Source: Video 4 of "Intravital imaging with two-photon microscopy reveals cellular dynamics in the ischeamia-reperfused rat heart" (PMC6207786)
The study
The authors film the beating left ventricle of living, anaesthetised, ventilated rats by two-photon microscopy, holding the heart surface with a suction stabiliser, in normal hearts and after ischaemia/reperfusion.

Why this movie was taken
It demonstrates the motion-analysis program on normal cardiomyocytes of a GFP-transgenic Lewis rat. Frames were aligned (shift and rotation), registered non-linearly, then distances between grid points were compared with the first frame. Top left: fluorescence; top right: the same with the grid; bottom: colour map without and with the grid. Green is GFP (cardiomyocytes). Red is probably isolectin B4 (endothelium), as the supplement names Video 2 as the source, but video numbering is inconsistent and it may be Texas Red dextran (blood). In a related figure red means contraction and blue relaxation; presumably the same here. Axes run 0 to 350, probably pixels. Source acquired at 15 frames/s; no clock or scale bar.

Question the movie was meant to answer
Once whole-heart movement is removed, what local movement of the muscle remains, and how does it vary across the field and over time?

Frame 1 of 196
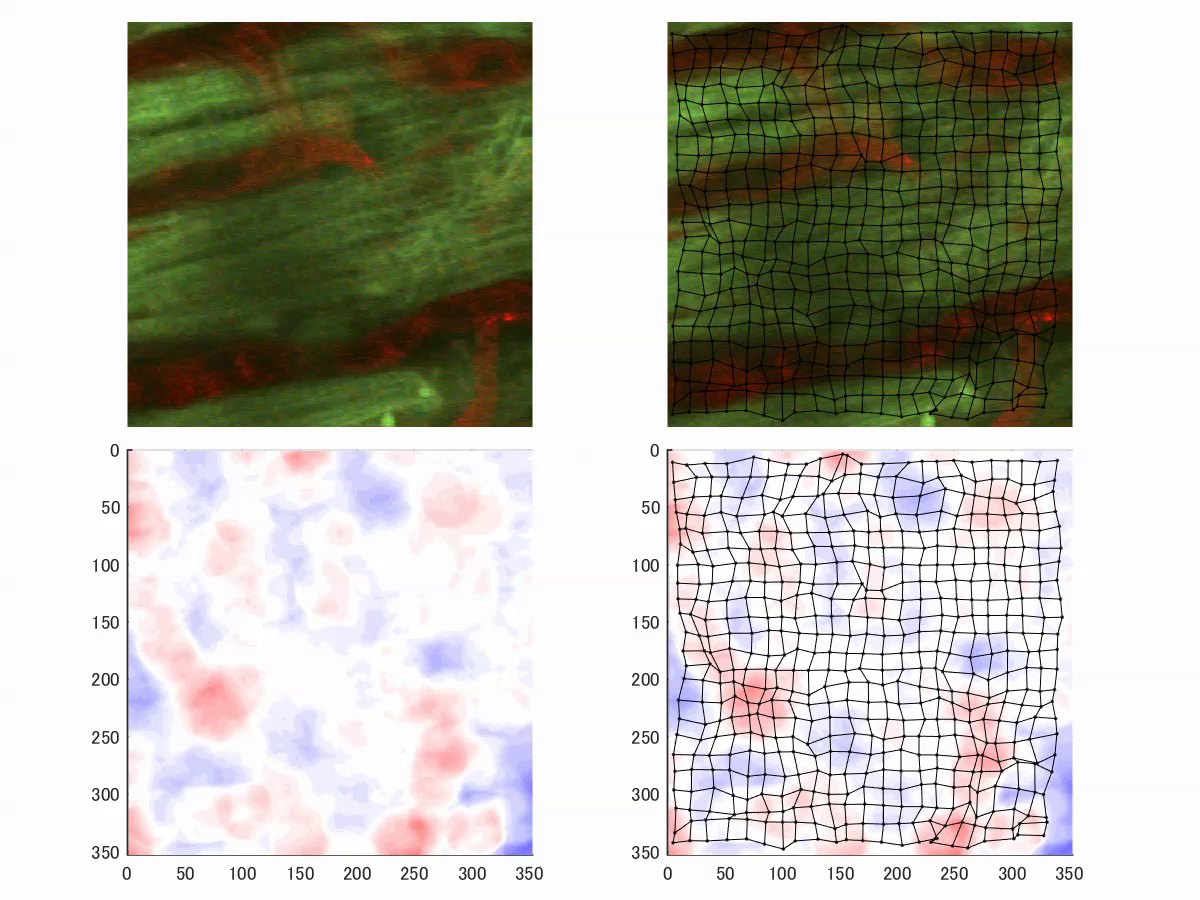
Cardiomyocytes of the living left ventricle, filled with GFP, lie here as closely packed parallel fibres in a field about 60 µm wide, and their fine lengthwise streaks probably reflect rows of myofibrils and mitochondria that exclude or hold GFP differently. Small vessels run in the clefts between them, mostly along the fibre axis. A faint branch crosses the muscle between the middle vessel and the one above it, and another branch leaves the lower vessel. The vessel label is most likely Texas Red-dextran in plasma: this field matches the study's dextran recording, whereas its isolectin recording shows another field with sharply outlined walls. Dark patches inside the vessels are then probably blood cells excluding the dye.

In a normal heart, each action potential releases calcium inside the myocytes, their sarcomeres shorten together, and the matrix and neighbouring cells pass the force on. An anaesthetised rat heart typically beats about five times a second, so 15 frames/s would catch only around three moments per beat. With bulk movement removed, the analysis asks what local shortening and lengthening remain. The fluorescence shown has itself been locally realigned, so local motion is carried by the grid and map more than by visible fibre movement.

At this moment weak patches of presumed contraction and relaxation sit side by side, and the upper vessel junction is quiet. These patches neither follow the fibres nor stop at vessels, so they may be residual strain or registration error, especially near the field edges. The phase of the beat cannot be told from one frame.

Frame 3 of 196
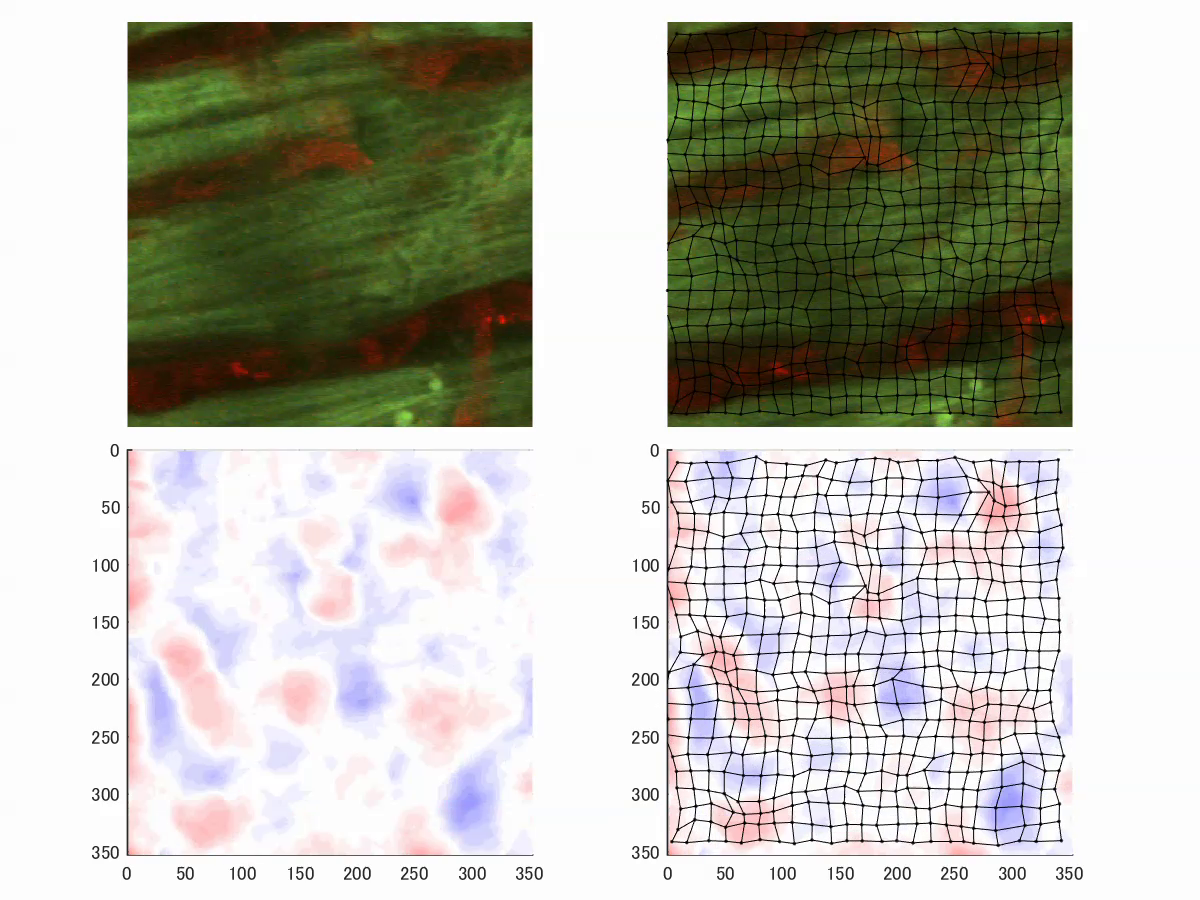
The myocytes show no field-wide shortening or lengthening here. Their fibres keep their course and spacing, while small strain patches rearrange. If the source rate holds, this spans about 0.13 s, probably over half a beat, so systole could fall between samples.

Beside the lower side vessel, presumed contraction gives way to relaxation, mostly in the last step. Yet two bright spots in the neighbouring myocyte move closer to that vessel, the opposite of lengthening along the fibres. Probably the muscle slid or tilted through the optical section, so a slanting vessel is cut at another depth. The upper side branch fading agrees with this, since capillaries do not vanish so quickly.

In the central muscle, a contraction patch near the field edge persists but runs obliquely across the fibres, as shortening along sarcomeres need not. Since the first displayed frame already had non-zero strain, it may not be the reference, and patches this weak are not secure evidence of local contraction.

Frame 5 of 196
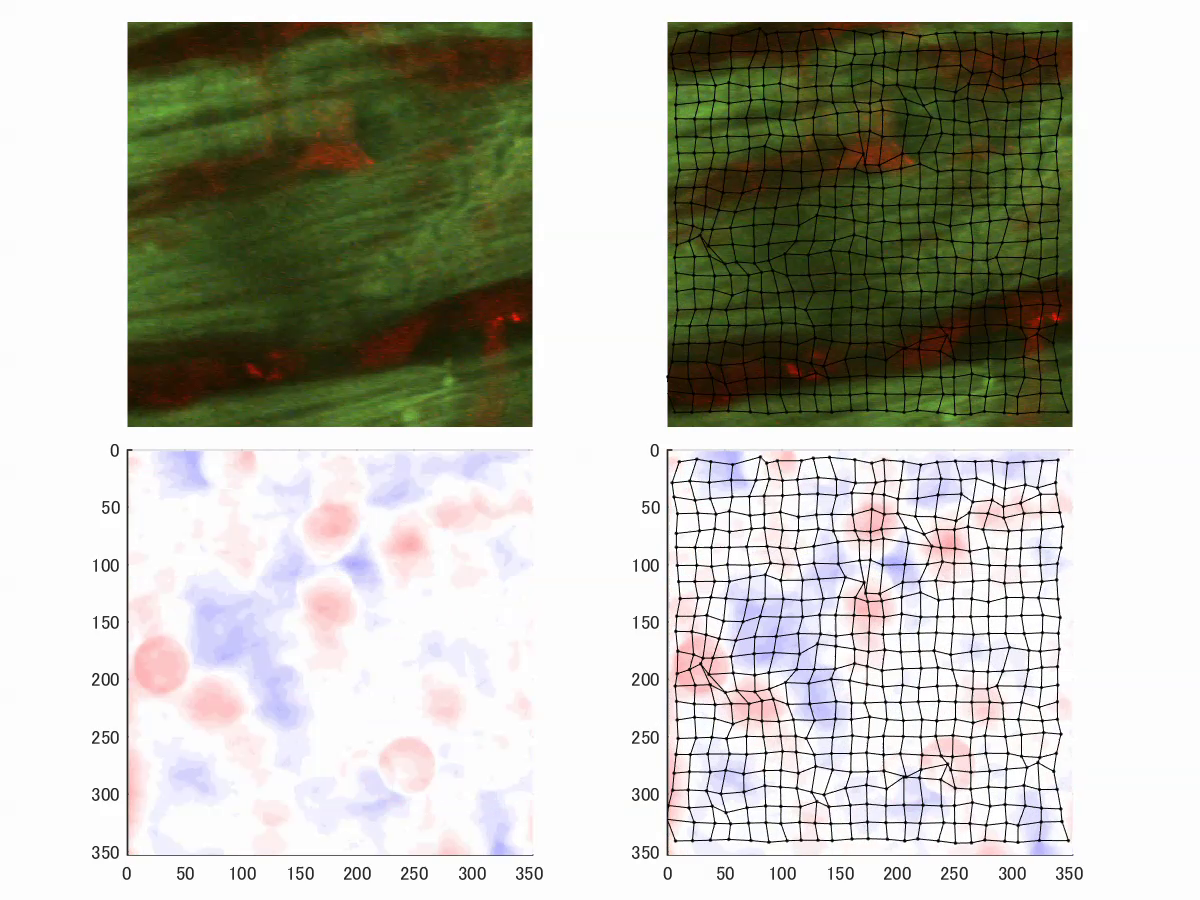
The lower myocytes and their vessel slide along the fibre axis relative to the muscle above, by a further 1 to 2 µm in two frames. The bright spots in the lower vessel and the neighbouring myocyte advance toward the side branch end, while the tip of the upper vessel junction stays put. Myocardial layers can shear past each other as the wall deforms, but line scanning of moving tissue, or realignment that holds the upper muscle better than the lower, could mimic this offset.

Blood is moving too. A dark gap opens in the lower vessel beside the side branch, and the middle vessel darkens away from its junction. With a plasma dye, such gaps are most simply blood cells replacing plasma from one frame to the next. The bright spots in the lower myocyte dim as well, which blood cells cannot explain, so a small shift in depth probably accompanies the slide.

The relaxation patch beside the side branch is mostly gone after one frame, although branch and nearest spot travel together with little change in spacing, so it was probably not true lengthening. New round, sharp-edged "contraction" discs sit on kinked grid points, more like mistracked points than shortening sarcomeres. Coordinated contraction along the fibres is still not evident.

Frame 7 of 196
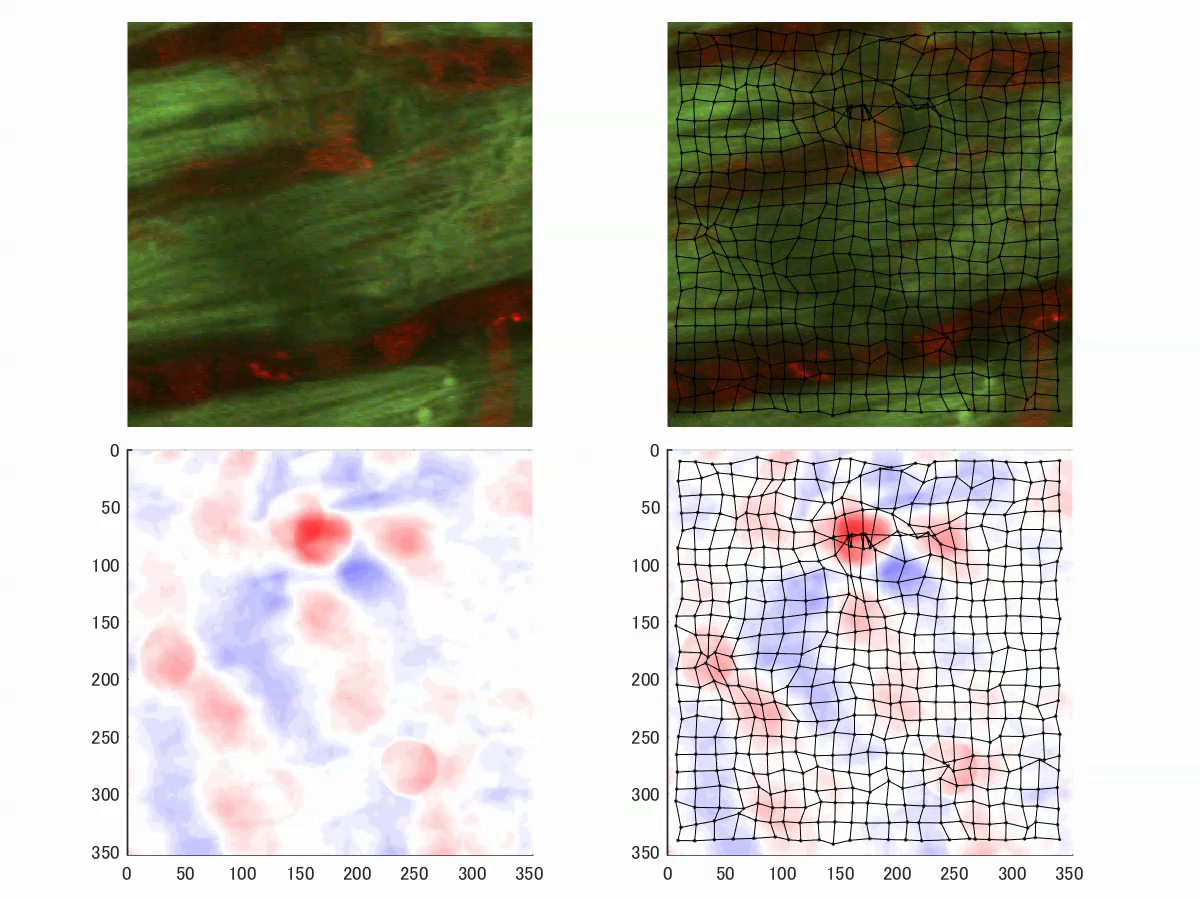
The muscle above the upper vessel junction is being carried out of the optical section. Over two frames its GFP signal falls by about a fifth, while presumed contraction climbs from almost nothing to a strong focus at the same place, with relaxation growing beside it. The lower myocyte, meanwhile, still creeps forward along the fibre axis, so the field has not yet begun to return.

Grid points pile up where bright myocytes give way to the dim tissue around the branch. Matching muscle to a different layer that has come into view would produce such crowding, so poor tracking at a changing depth is likelier than a local twitch, although real compression around the junction remains possible. The realigned fluorescence cannot settle this, because it is made to stay still. Intense patches in the central muscle flare and fade within one frame.

Rounded dark gaps interrupt the vessel label, and the stretch of lower vessel that had darkened beside its branch is bright again. These changes fit blood cells travelling through dyed plasma and need no vessel movement.

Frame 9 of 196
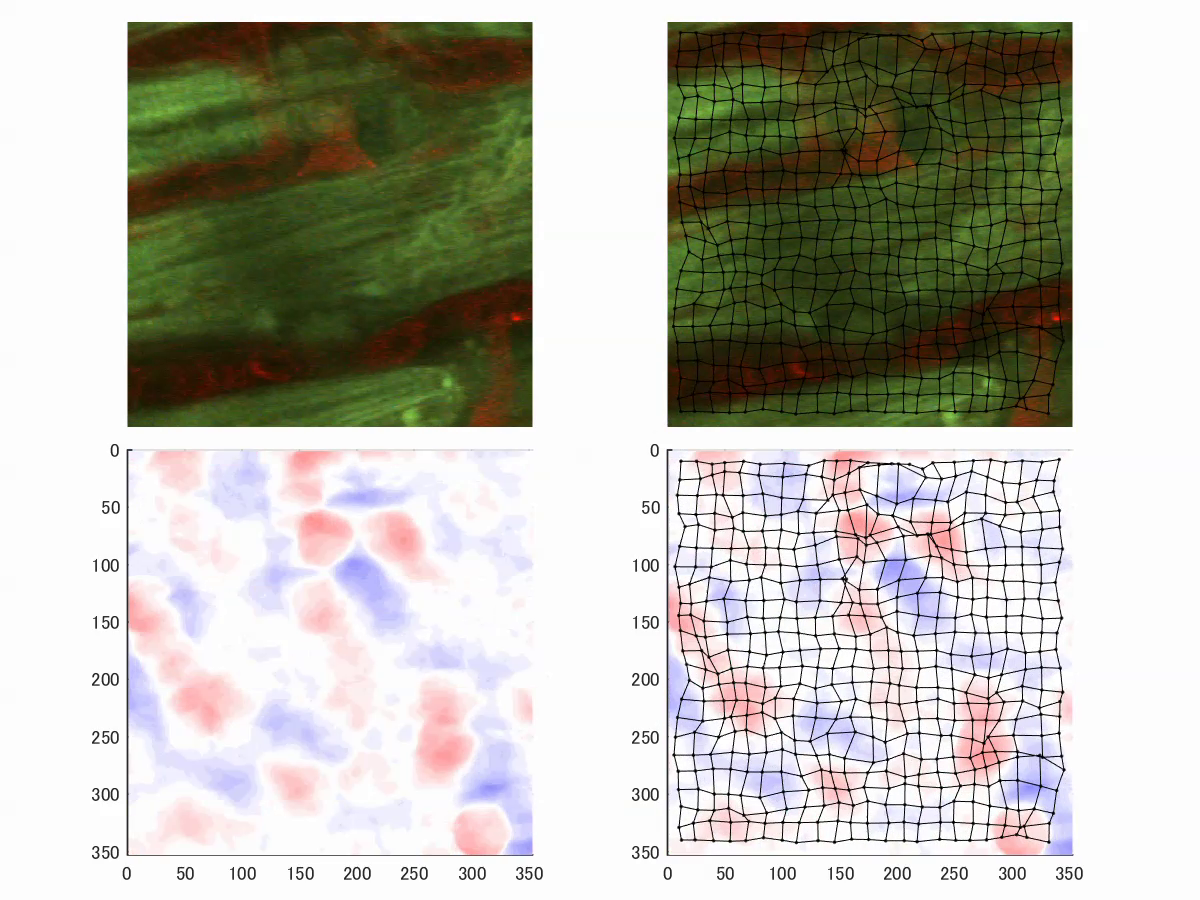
The muscle above the junction now comes back into the optical section. Its GFP signal has recovered most of what it lost, and the lower myocyte slides back about 1 µm along the fibre axis, its first reversal. If 15 frames/s holds, departure and return took about 0.27 s, so they are more likely part of a breath than of a single heartbeat.

The strong presumed contraction over the upper branch drops sharply in one frame as its stacked grid points separate, then persists weakly. It thus falls as the original muscle layer returns, which supports mistracking across depths over a local twitch. A new paired patch of contraction and relaxation appears along the lower side branch, where the grid is pulled inward.

Dye again runs continuously along the middle vessel to its junction, where it had been interrupted four frames ago. Plasma filling the space between passing blood cells explains this most simply, although the vessel may also have moved back into the plane.

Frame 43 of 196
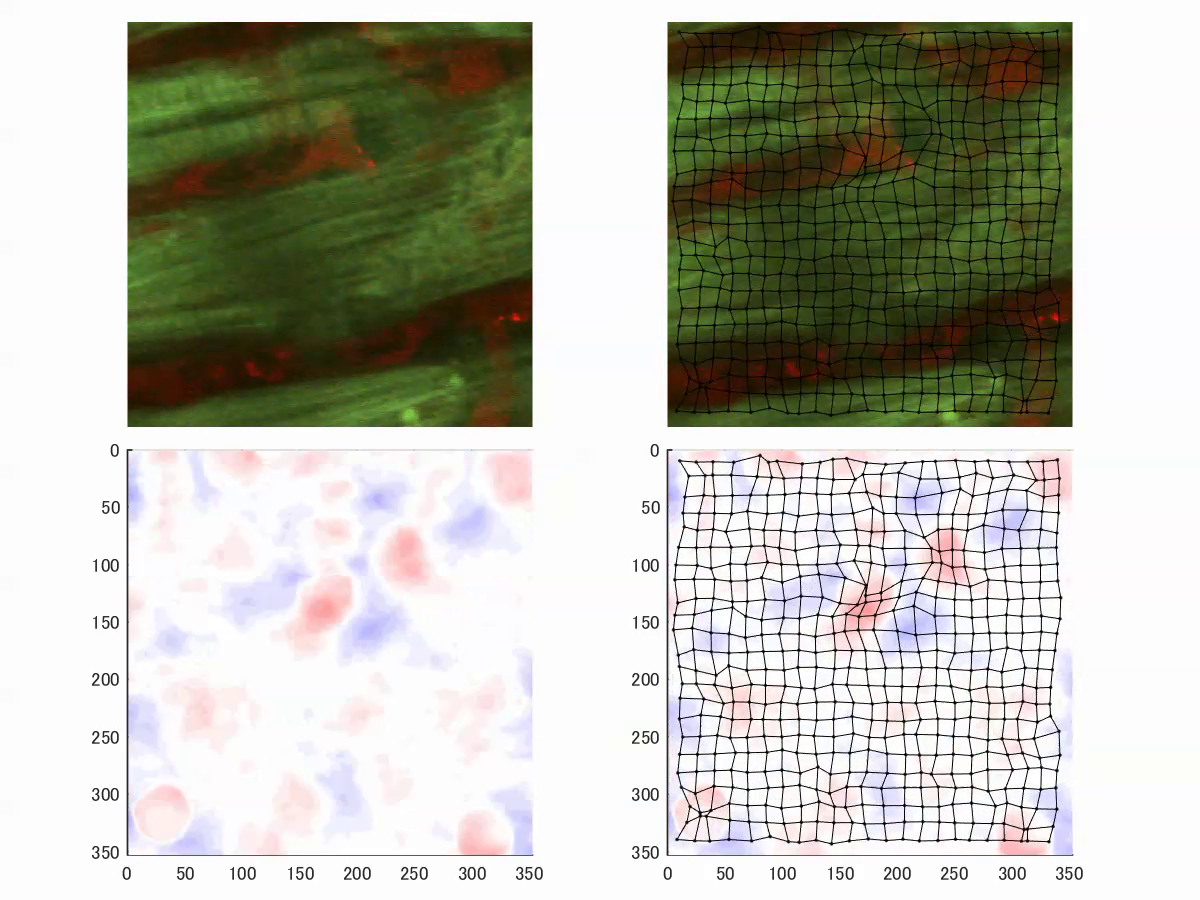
The myocardium is going through a repeating deformation and returning to nearly the same state, with vessel layout and fibre course preserved after several cycles. In the latest cycle the muscle starts near its reference shape. Over about three frames presumed contraction builds around the upper vessel branch, with relaxation on its flanks, and it peaks for two frames before collapsing within two. As it builds, the myocytes above the junction lose about a third of their GFP signal and the crossing branch appears in their place, then the myocytes brighten again. Now only weak patches remain, and the lower side branch dims.

The strongest patches recur where they were before, by the upper branch and in a few spots in the central muscle. They therefore follow a cycle. Because the focus grows exactly as one tissue layer replaces another, it is probably largely an error repeated whenever the same tissue moves through the plane, though real local compression is not excluded.

Peaks come seven to eleven frames apart, most often about eight. At 15 frames/s that is roughly 0.5 s, nearer a fast ventilation rhythm than a rat heartbeat of about three frames.

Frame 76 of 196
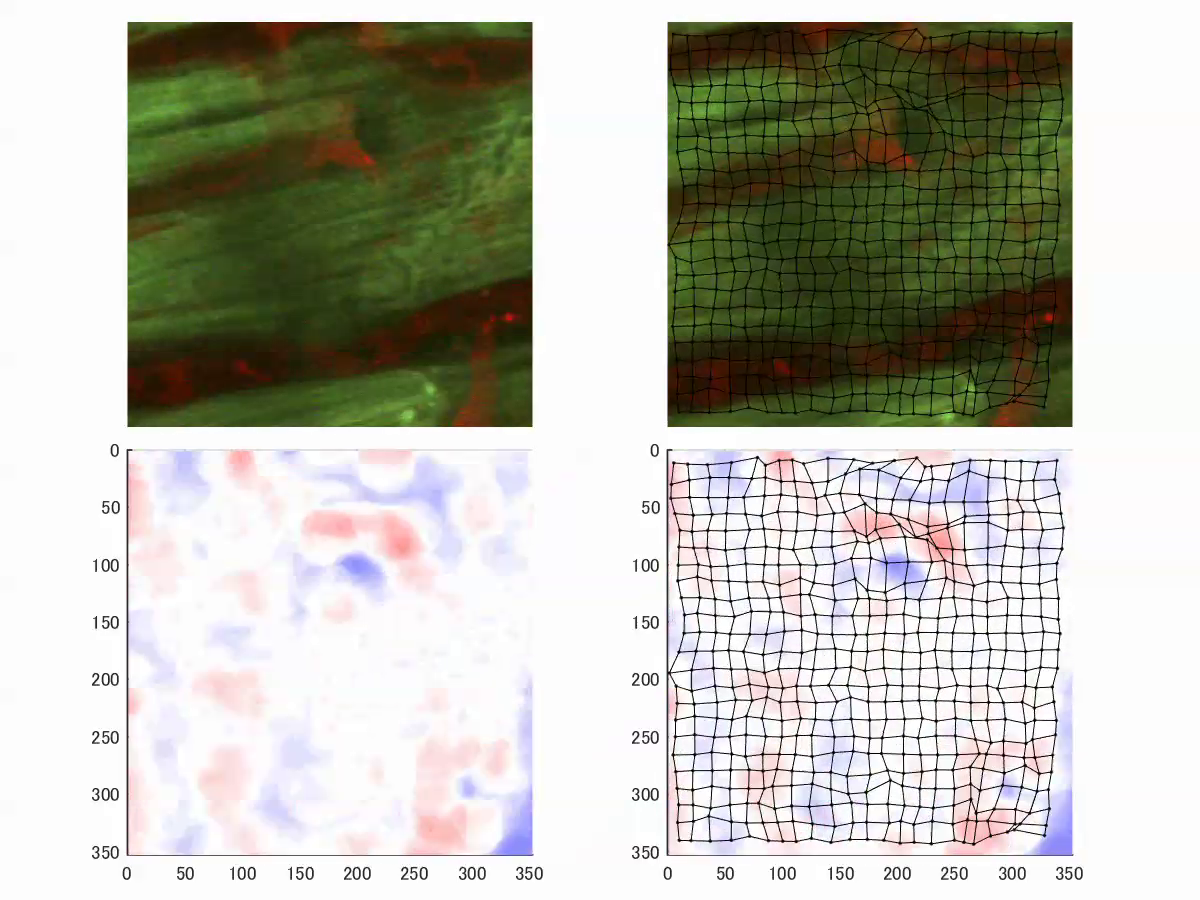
The myocardium keeps its architecture and is still cycling, but more weakly. The muscle above the upper junction now stays fairly bright for several frames running, and the contraction around the junction peaks lower than before, rising twice within four frames and then staying low. The tissue is probably making a smaller or less regular excursion through the optical section. The dark space beside the junction is deep now, as it also was in earlier phases of the cycle, so it does not show a lasting change of depth.

Presumed contraction beside the lower vessel surges for about two frames and fades, next to a side branch that was already in view and stays in view. It is round, sits on crowded grid points and does not extend along the fibres, so mistracking near the vessel is likelier than shortening.

The bright spots where the lower branch joins keep their place over roughly two seconds while the dye around them changes. This favours something fixed to the vessel wall over flowing blood. Coordinated shortening along the fibres is still not evident.

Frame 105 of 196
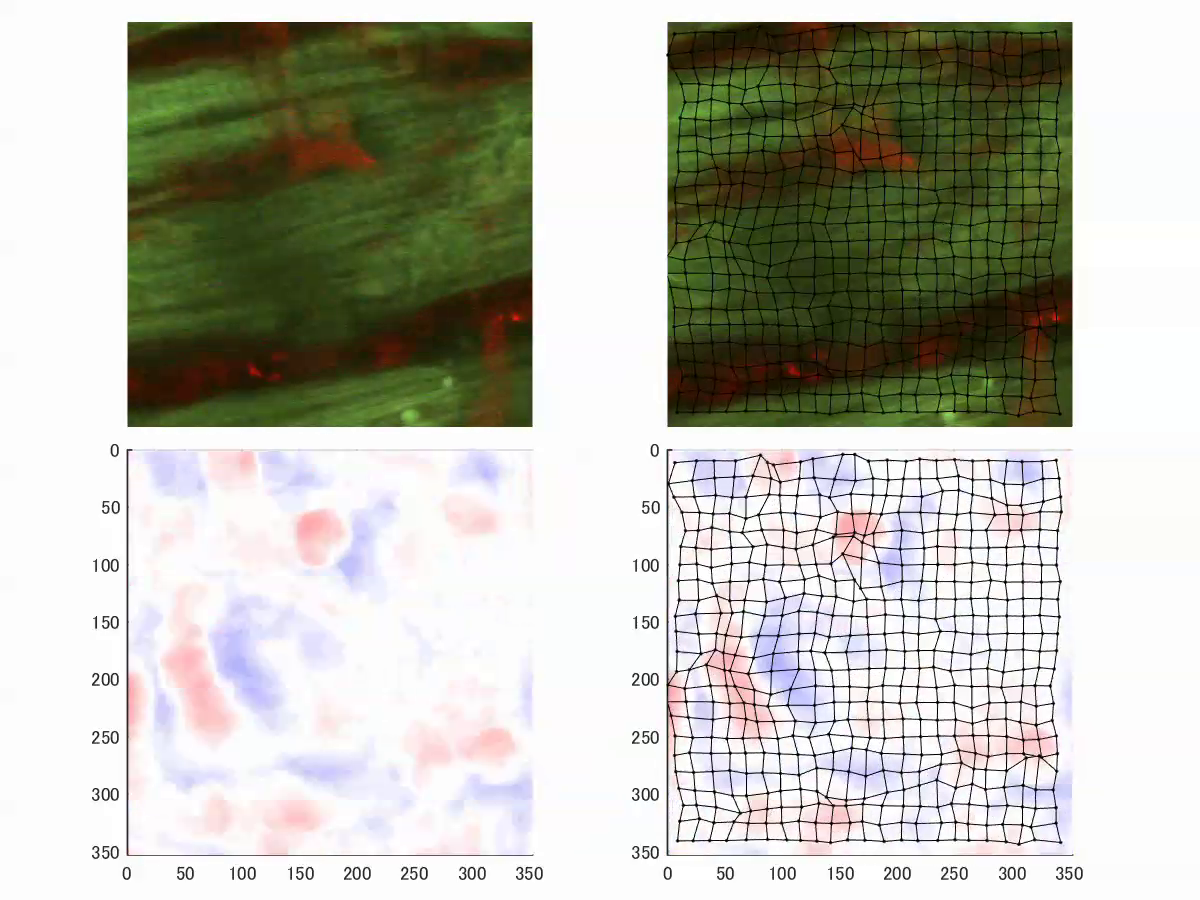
The myocardium again deforms and recovers reversibly. Its fibre course, vessel layout and the bright spots in the lower myocyte and at the lower branch persist, so the muscle shows no lasting structural change.

In the latest cycle, presumed contraction grows from near rest to a focus above the upper vessel junction in about three frames, then fades over the next three. As it grows, the junction stands more upright into its side branch, a dark space opens beside it and the myocytes above lose about a third of their GFP signal; all reverse as it fades. Real tissue is therefore tilting, or moving in depth, beneath this signal. Grid points drawn into one focus also stretch their surroundings, so the flanking relaxation need not mean lengthening myocytes. The surrounding fibres look still, but realignment would make them so, and this cannot exclude some shortening.

The peak's two frames are one image shown twice, so its plateau here is partly a display effect. Such repeats are sparse and regular, so they change the roughly 0.5 s period by only a few per cent.

